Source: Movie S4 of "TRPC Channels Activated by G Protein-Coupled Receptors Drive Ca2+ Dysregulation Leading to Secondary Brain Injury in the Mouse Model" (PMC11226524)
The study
The authors use mice lacking Trpc genes, which encode non-selective cation channels coupled to Gq-type receptors, to test what these channels do in calcium handling, glutamate damage and brain injury. In Purkinje neurons, earlier work linked TRPC3 to the glutamate receptor mGluR1.

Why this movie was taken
It is the Trpc3 knockout part of a wildtype versus knockout comparison. An acute parasagittal cerebellar slice (400 µm) from an adult mouse is bathed for 10 min in 100 µM DHPG, which activates class I metabotropic glutamate receptors. The calcium sensor GCaMP5g (brighter when calcium rises) was delivered by AAV at postnatal day 3; it is expressed in Purkinje neurons, not granule cells. Confocal, single panel, 6 frames per min; the baseline image just before drug was subtracted. Display runs from dark blue to white; no colour scale is given. Opening labels: PL, Purkinje neuron layer; ML, molecular layer (dendritic arbors). Scale bar 100 µm. No clock is visible in the two frames seen; whether washout is included is unsure.

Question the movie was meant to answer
Without TRPC3, does the calcium signal change during DHPG, and if so where, when and for how long?

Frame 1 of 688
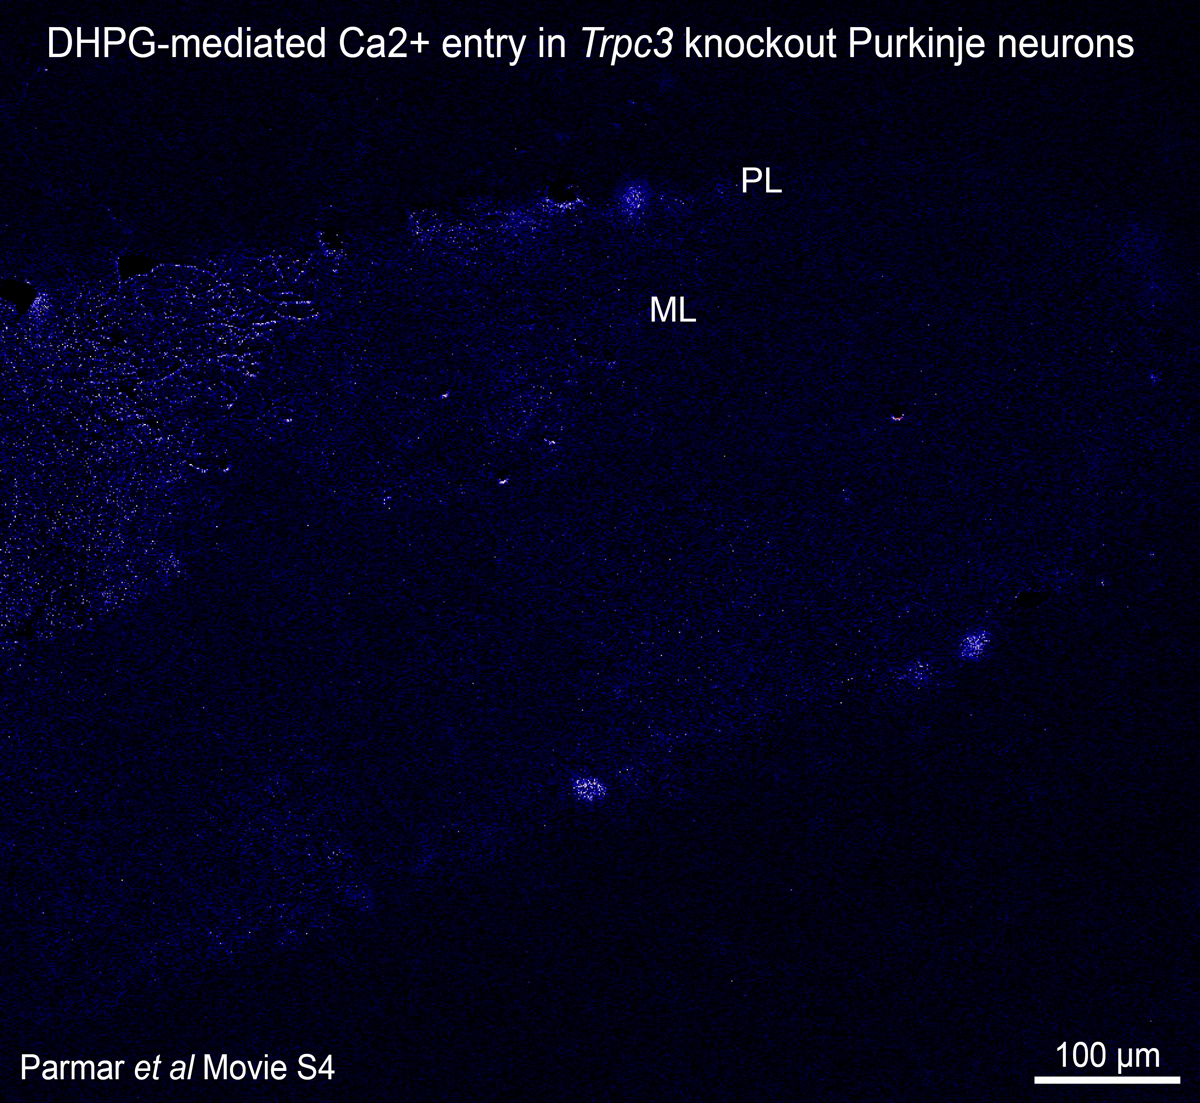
Purkinje neurons form a single row of cell bodies and send flattened dendritic trees into the molecular layer, where parallel fibres contact their spines. Here two rows face each other roughly 300 to 400 µm apart, so the tissue between is probably the molecular layers of two apposed folia; the granule cells beyond each row lack sensor and stay dark. From other work, glutamate acting on mGluR1 engages Gq and phospholipase C, which releases stored calcium through IP3 receptors and opens TRPC3, carrying a slow inward current of sodium and calcium. DHPG drives this receptor directly, so the knockout asks how much calcium signal remains without that channel.

A few scattered Purkinje cell bodies in both rows stand clearly above the subtracted baseline, so calcium is raised in them and this labelled title picture need not show the tissue at rest. No arbor is uniformly lit and most of the molecular layer is near zero. Speckle and thin branch outlines fill one cluster of dendritic trees; these probably mark strongly expressing cells, whose noise and slight movement survive subtraction. Several somata beside that cluster are cleanly black: their signal is at or below baseline, or was already saturated, so they cannot be read as calcium-free.

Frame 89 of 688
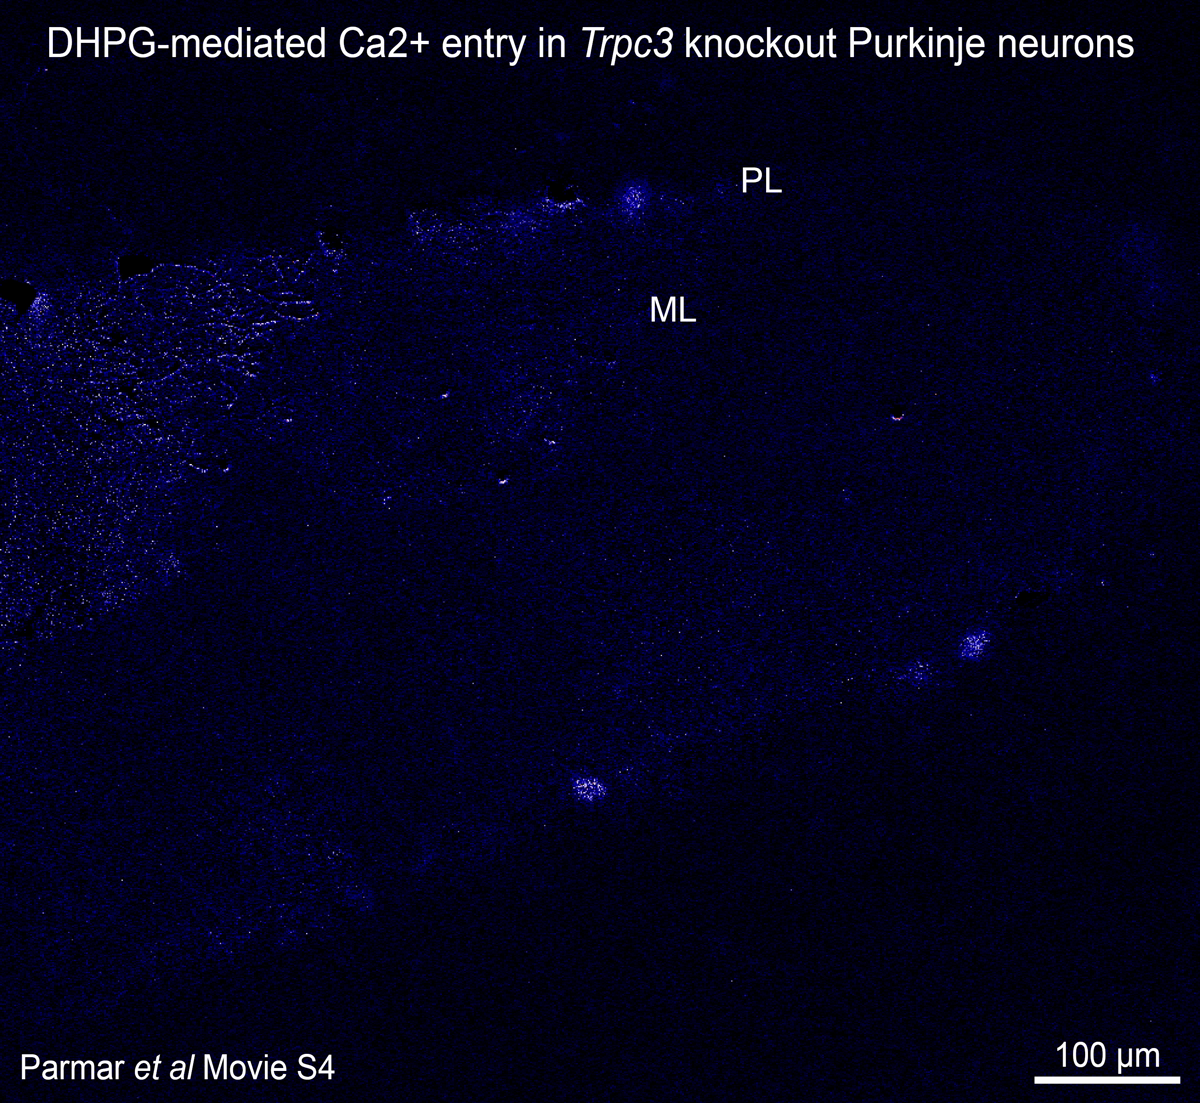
The Purkinje neurons show no calcium change over this interval: no soma brightens, no arbor fills, and the molecular layer stays near zero. This should not be read as a failed DHPG response in the knockout. Even the fine speckle over the strongly expressing dendrites and somata repeats point for point, whereas separately acquired images would carry fresh detector noise and at least slight GCaMP fluctuation. One picture is being held while the layer labels are shown, so no biological time has passed and the title cannot be counted into the time course.

The state of the mGluR1 pathway without TRPC3 thus remains untested here, including whether IP3-driven store release can still raise calcium. The few bright somata also cannot yet be called steady or transient, since a single repeated image cannot show how their calcium changes.

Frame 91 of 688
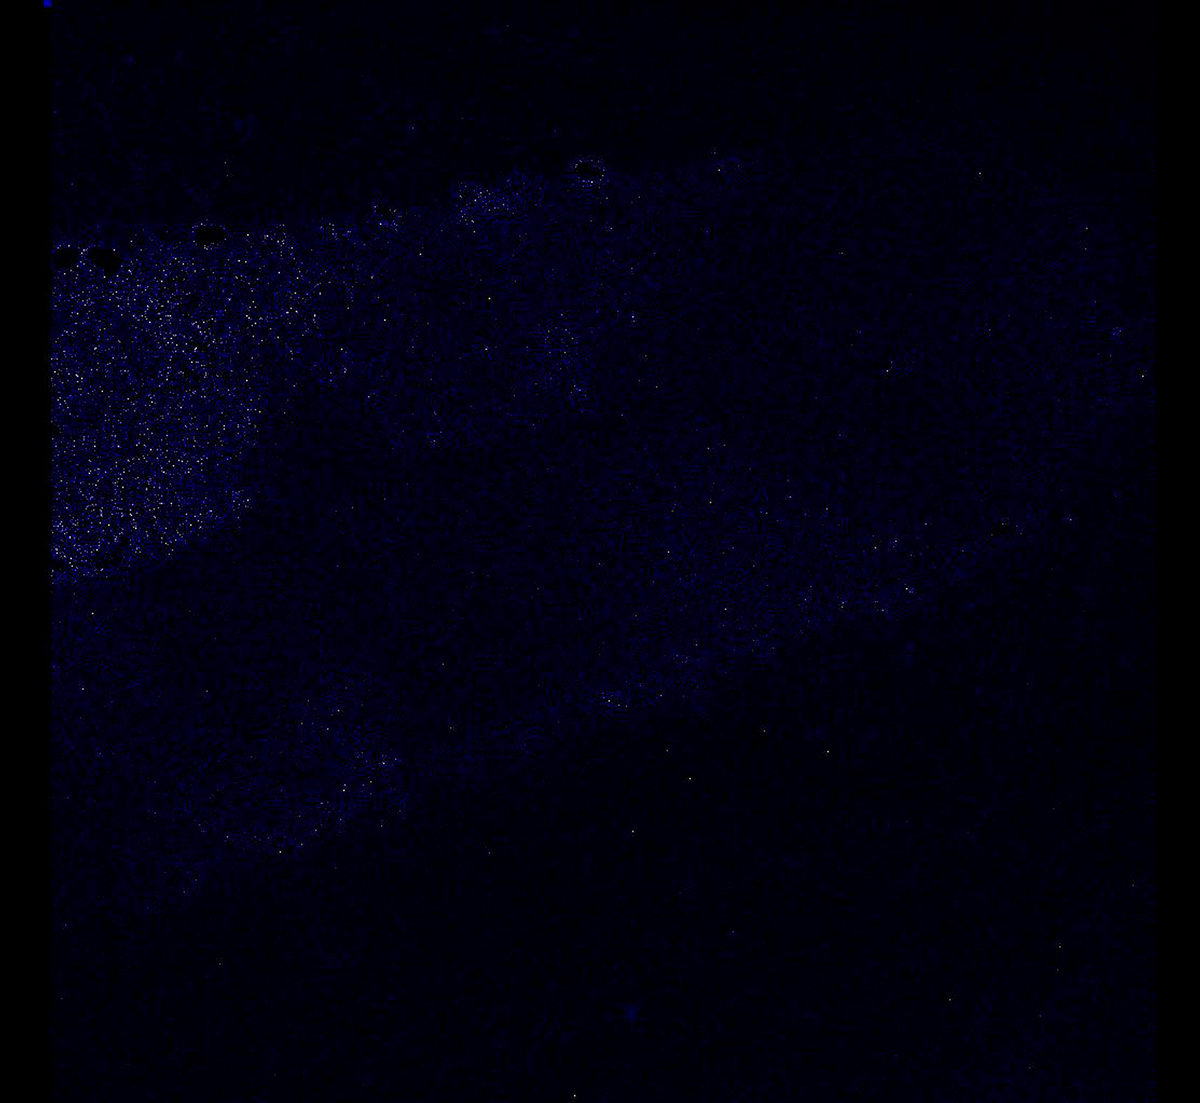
The Purkinje neurons now look close to rest, as a genuinely different image replaces the held title frame. The speckle pattern is new, the field is reframed, and the same two rows of neurons remain recognisable. No dendritic tree fills and no soma brightens, so no DHPG response is visible yet. This is probably at or near the subtracted baseline taken just before the drug, although the moment DHPG reaches the cells cannot be read.

The strongly expressing arbors now show only scattered grain, without continuous branch outlines, which fits detector noise over bright GCaMP rather than calcium waves. Several somata along the upper row are clean black with grainy rims. Saturation in both baseline and current images would explain that absence of noise, so those cells could hide a further rise.

The somata that stood out in both rows on the title are at background here. Their brightness there was therefore a calcium rise at another moment of the recording, neither a fixed property such as strong expression nor their starting state.

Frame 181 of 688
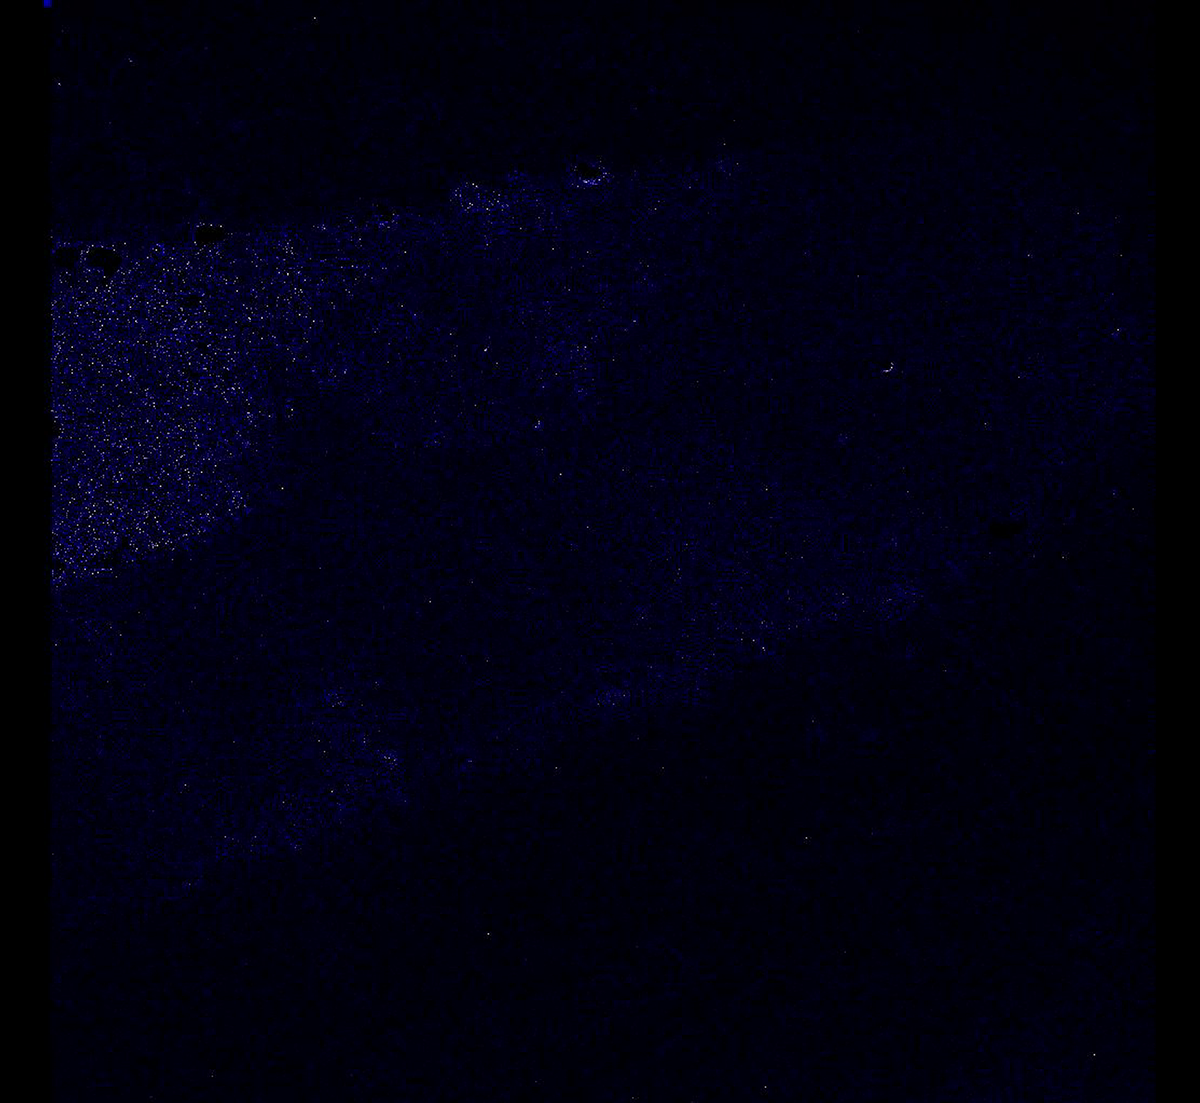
The Purkinje neurons remain close to their pre-drug calcium level: no arbor fills, no wave crosses the molecular layer, and neither row of somata lights up together. The strongly expressing dendritic trees keep the same outline while their grain reshuffles, and any slight thickening is no larger than flicker. This is not evidence that DHPG fails without TRPC3, because drug arrival is not marked.

The exceptions are small and local. One soma in the upper row gains a brighter rim mainly on its molecular-layer side, slowly and steadily, which fits tissue movement better than calcium entry, although a small rise in neighbouring cytoplasm is possible. A patch in the opposite row darkens below its surroundings and widens step by step through the interval, to about the size of a soma. No bright edge grows opposite it as a shift would produce, so that cell's calcium has probably been falling below baseline, though a focus change is possible. A tiny bright crescent persists in the molecular layer, too small and isolated to represent a dendritic mGluR1 response.

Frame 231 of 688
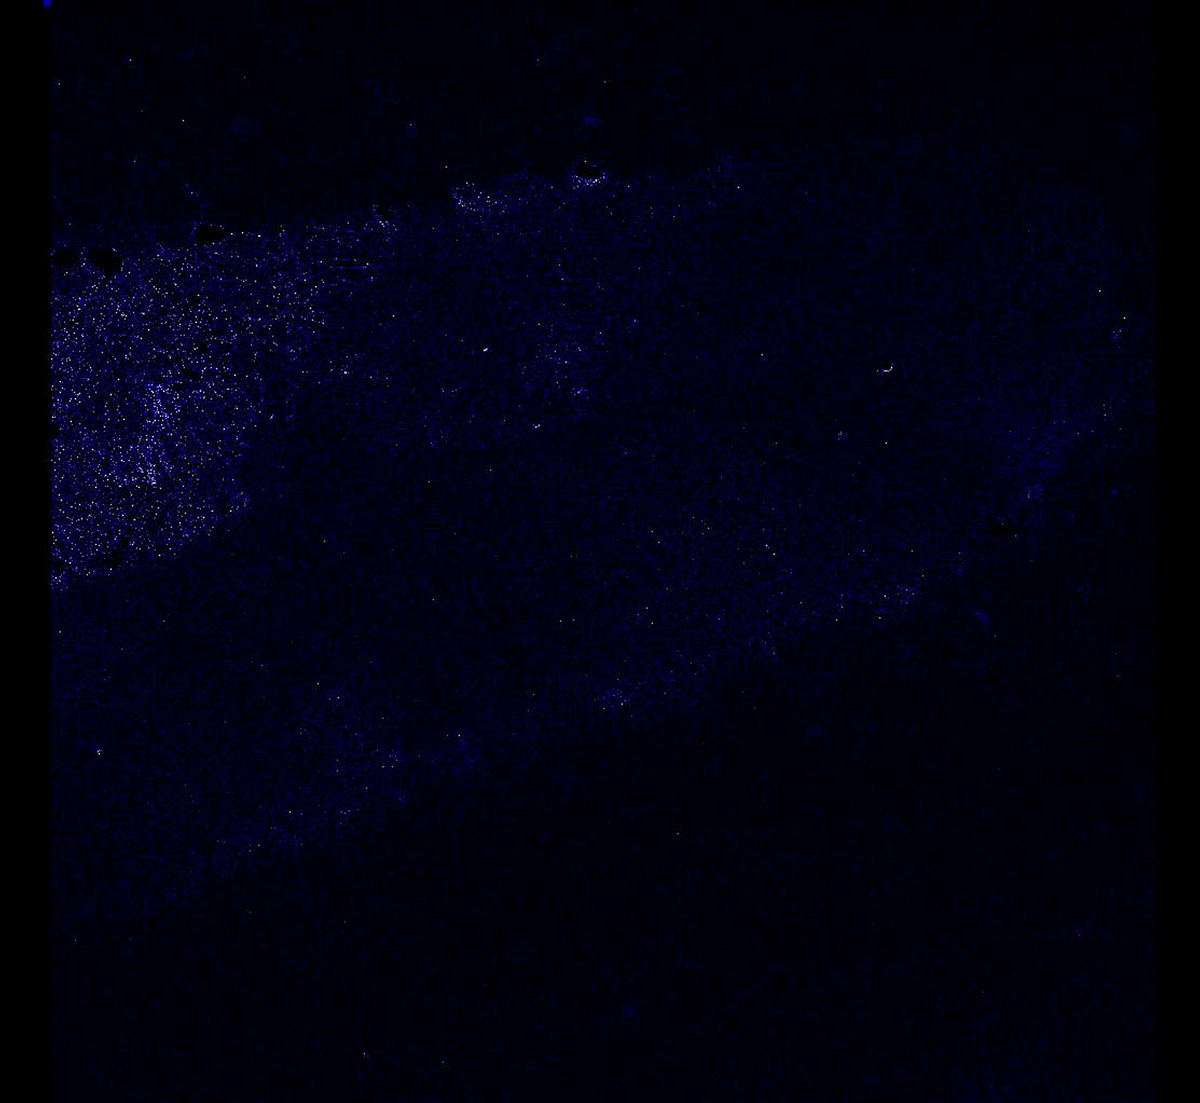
Calcium has begun to rise in the dendrites of two separate groups of Purkinje neurons. Within the strongly expressing cluster, one narrow stretch of arbor in mid molecular layer brightens abruptly in the last acquisition, while the surrounding dendrites keep their usual grain. In the same acquisition a faint wedge of molecular layer near the bend of the opposite row lights up, roughly 100 µm across and tapering toward the Purkinje cell layer. That outline matches a dendritic tree or a few overlapping trees, so at least one weakly expressing arbor seems to fill, dimly. A short process on the granule-layer side below the bend, possibly an axon, had brightened slightly one or two acquisitions earlier.

Two distant sites rising together, each with its own boundary, fit calcium released or admitted within dendritic trees better than slice movement. If DHPG has arrived, mGluR1 may be raising calcium through IP3-driven store release, which in other work persists without TRPC3 (PMC5444899), although voltage-gated entry or spontaneous dendritic spiking could look the same. The somata do not brighten with them, but some may be saturated. Each acquired image is held for about ten playback frames, so the dendritic onset takes no more than 10 s.

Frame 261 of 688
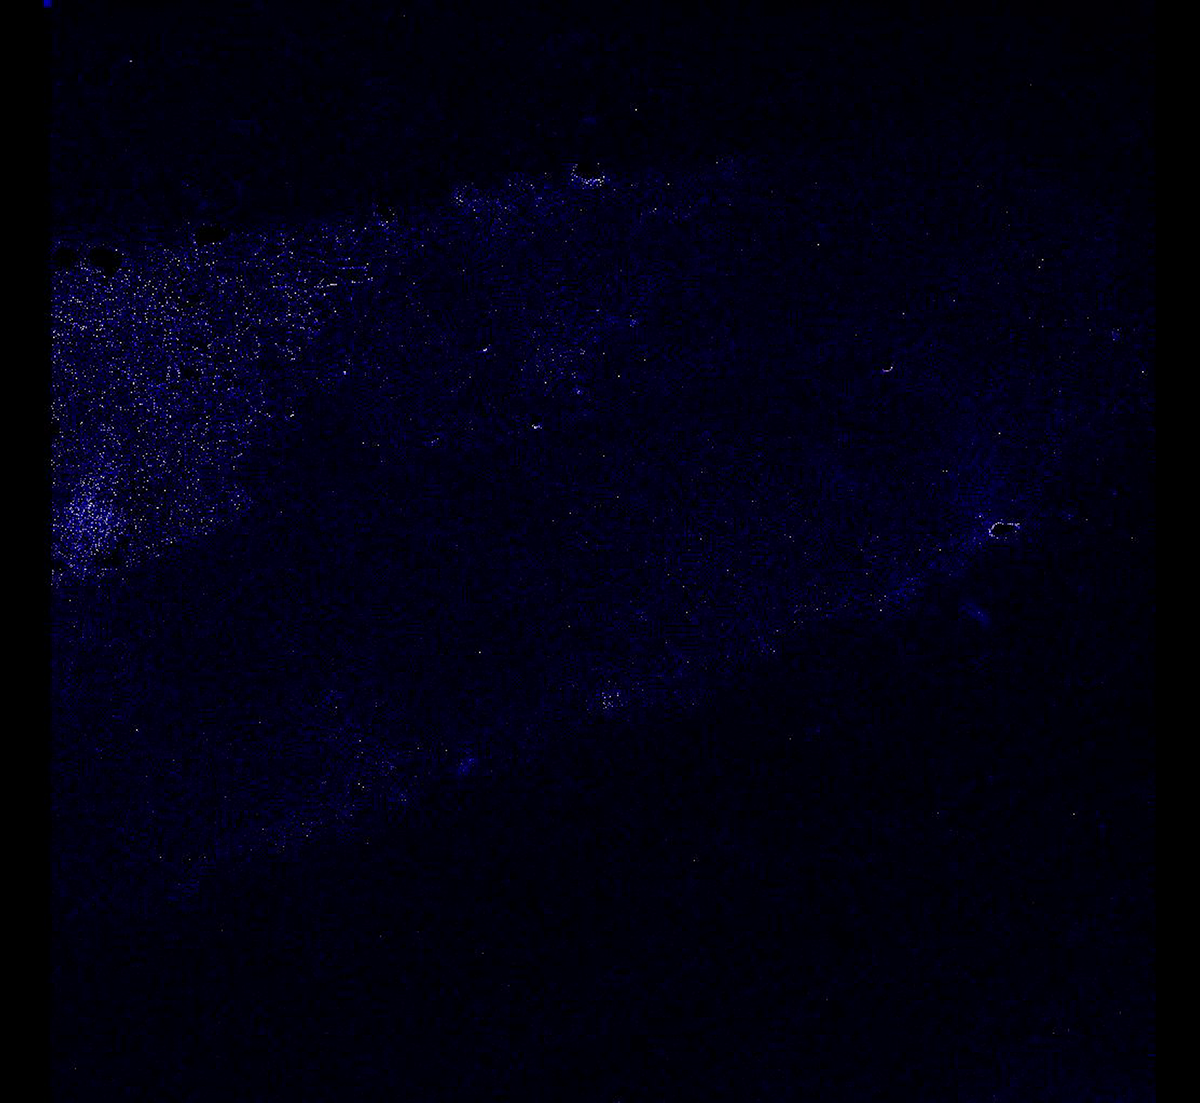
Purkinje neurons are now producing shifting dendritic calcium rises, and in one cell the signal has reached the soma. In the strongly expressing cluster, the active patch leaves mid arbor for the distal dendrites, becomes diffuse, then gathers distally again. That back-and-forth argues against one steadily travelling wave and fits repeated release or spiking in different branches, or in neighbouring cells with overlapping trees; at roughly 10 s per image, faster links would be missed.

Near the bend of the opposite row, the dim molecular-layer glow widens and moves along the row away from the bend, until a fan stands directly over the darkened soma. Two acquisitions after the glow began, that soma gains a sharp, complete rim around a black core within a single image. Dendrites and soma lighting together suggest that one cell's whole tree is active, at low brightness. Saturation at baseline probably blanks the core, while the wider dark patch seen before had more likely reflected a real fall below baseline that has now reversed.

Elsewhere most cells remain quiet. If DHPG is present, IP3-driven release or voltage-gated entry can still raise calcium without TRPC3, but spontaneous activity remains possible.

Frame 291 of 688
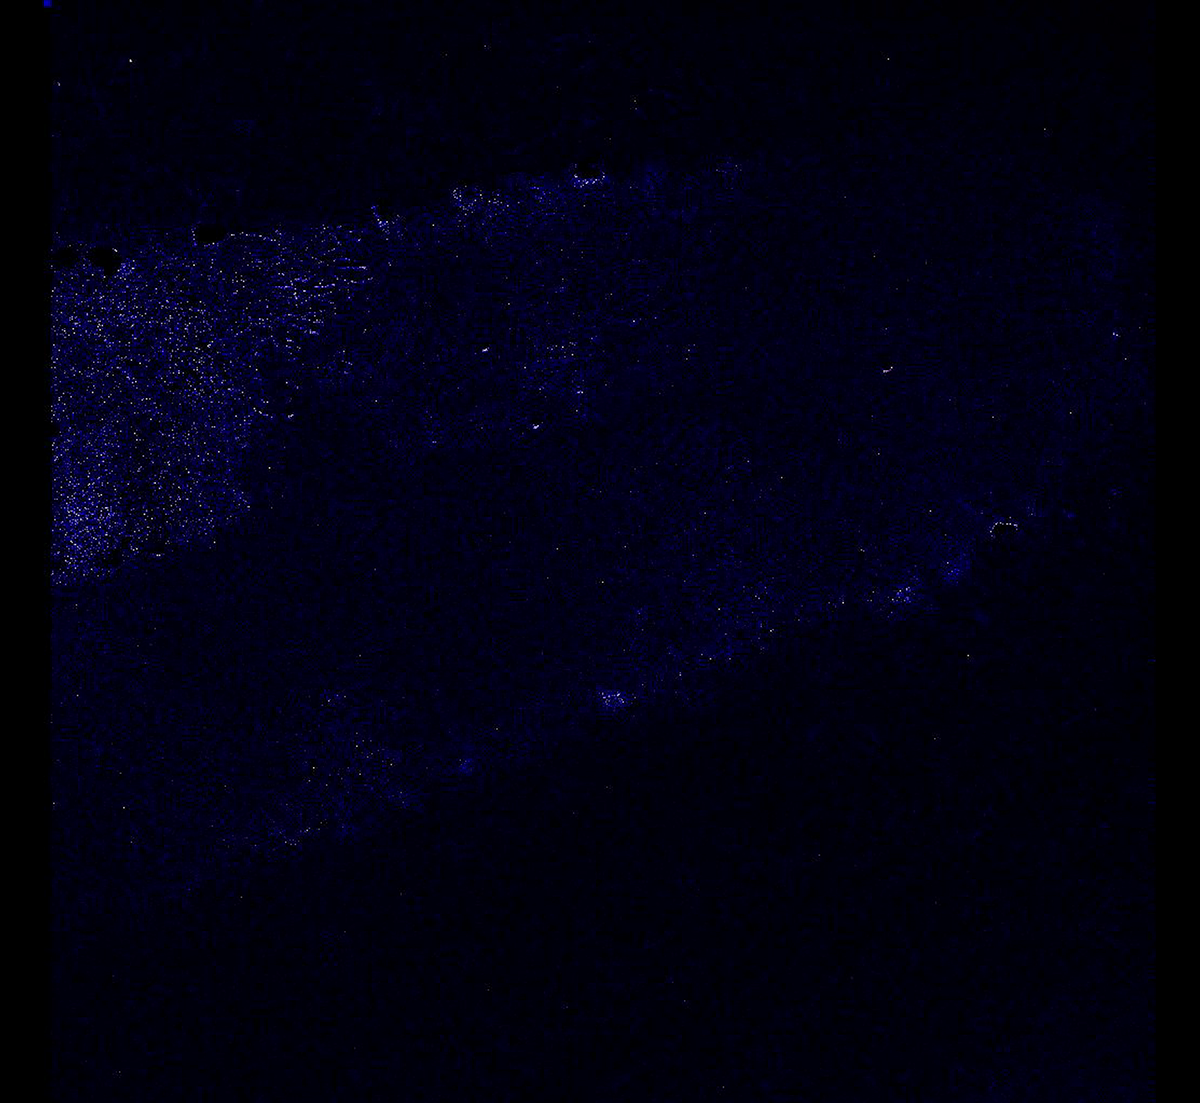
Calcium is now rising modestly in more Purkinje cell bodies of both rows, while the strongest dendritic event subsides. In the strongly expressing cluster, the distal patch swells and brightens to a peak one acquisition in, then drops and spreads into a weaker glow across the neighbouring distal arbor. That rise and decline over tens of seconds is slow for a single dendritic spike and fits IP3-driven release followed by pumping back into stores, or a burst of spikes smoothed by GCaMP.

In the opposite row activity spreads away from the bend. The dim molecular-layer glow has moved along it by about 100 µm in the minute since it began, near 1.6 µm per second, and three somata brighten in place behind and ahead of it while the glow over the black-cored soma weakens and its rim thins. This pace fits neighbouring cells being recruited in turn, perhaps as bath drug reaches them or by a diffusible signal, and is far too slow for firing to spread through synapses. Several somata in the upper row also gain stronger rims, although slight movement could contribute.

This recruitment makes bath-applied DHPG more plausible than isolated spontaneous events. If so, some mGluR1-linked calcium signalling survives without TRPC3, in dim dendritic trees as well as somata, but no bright rise fills the molecular layer.

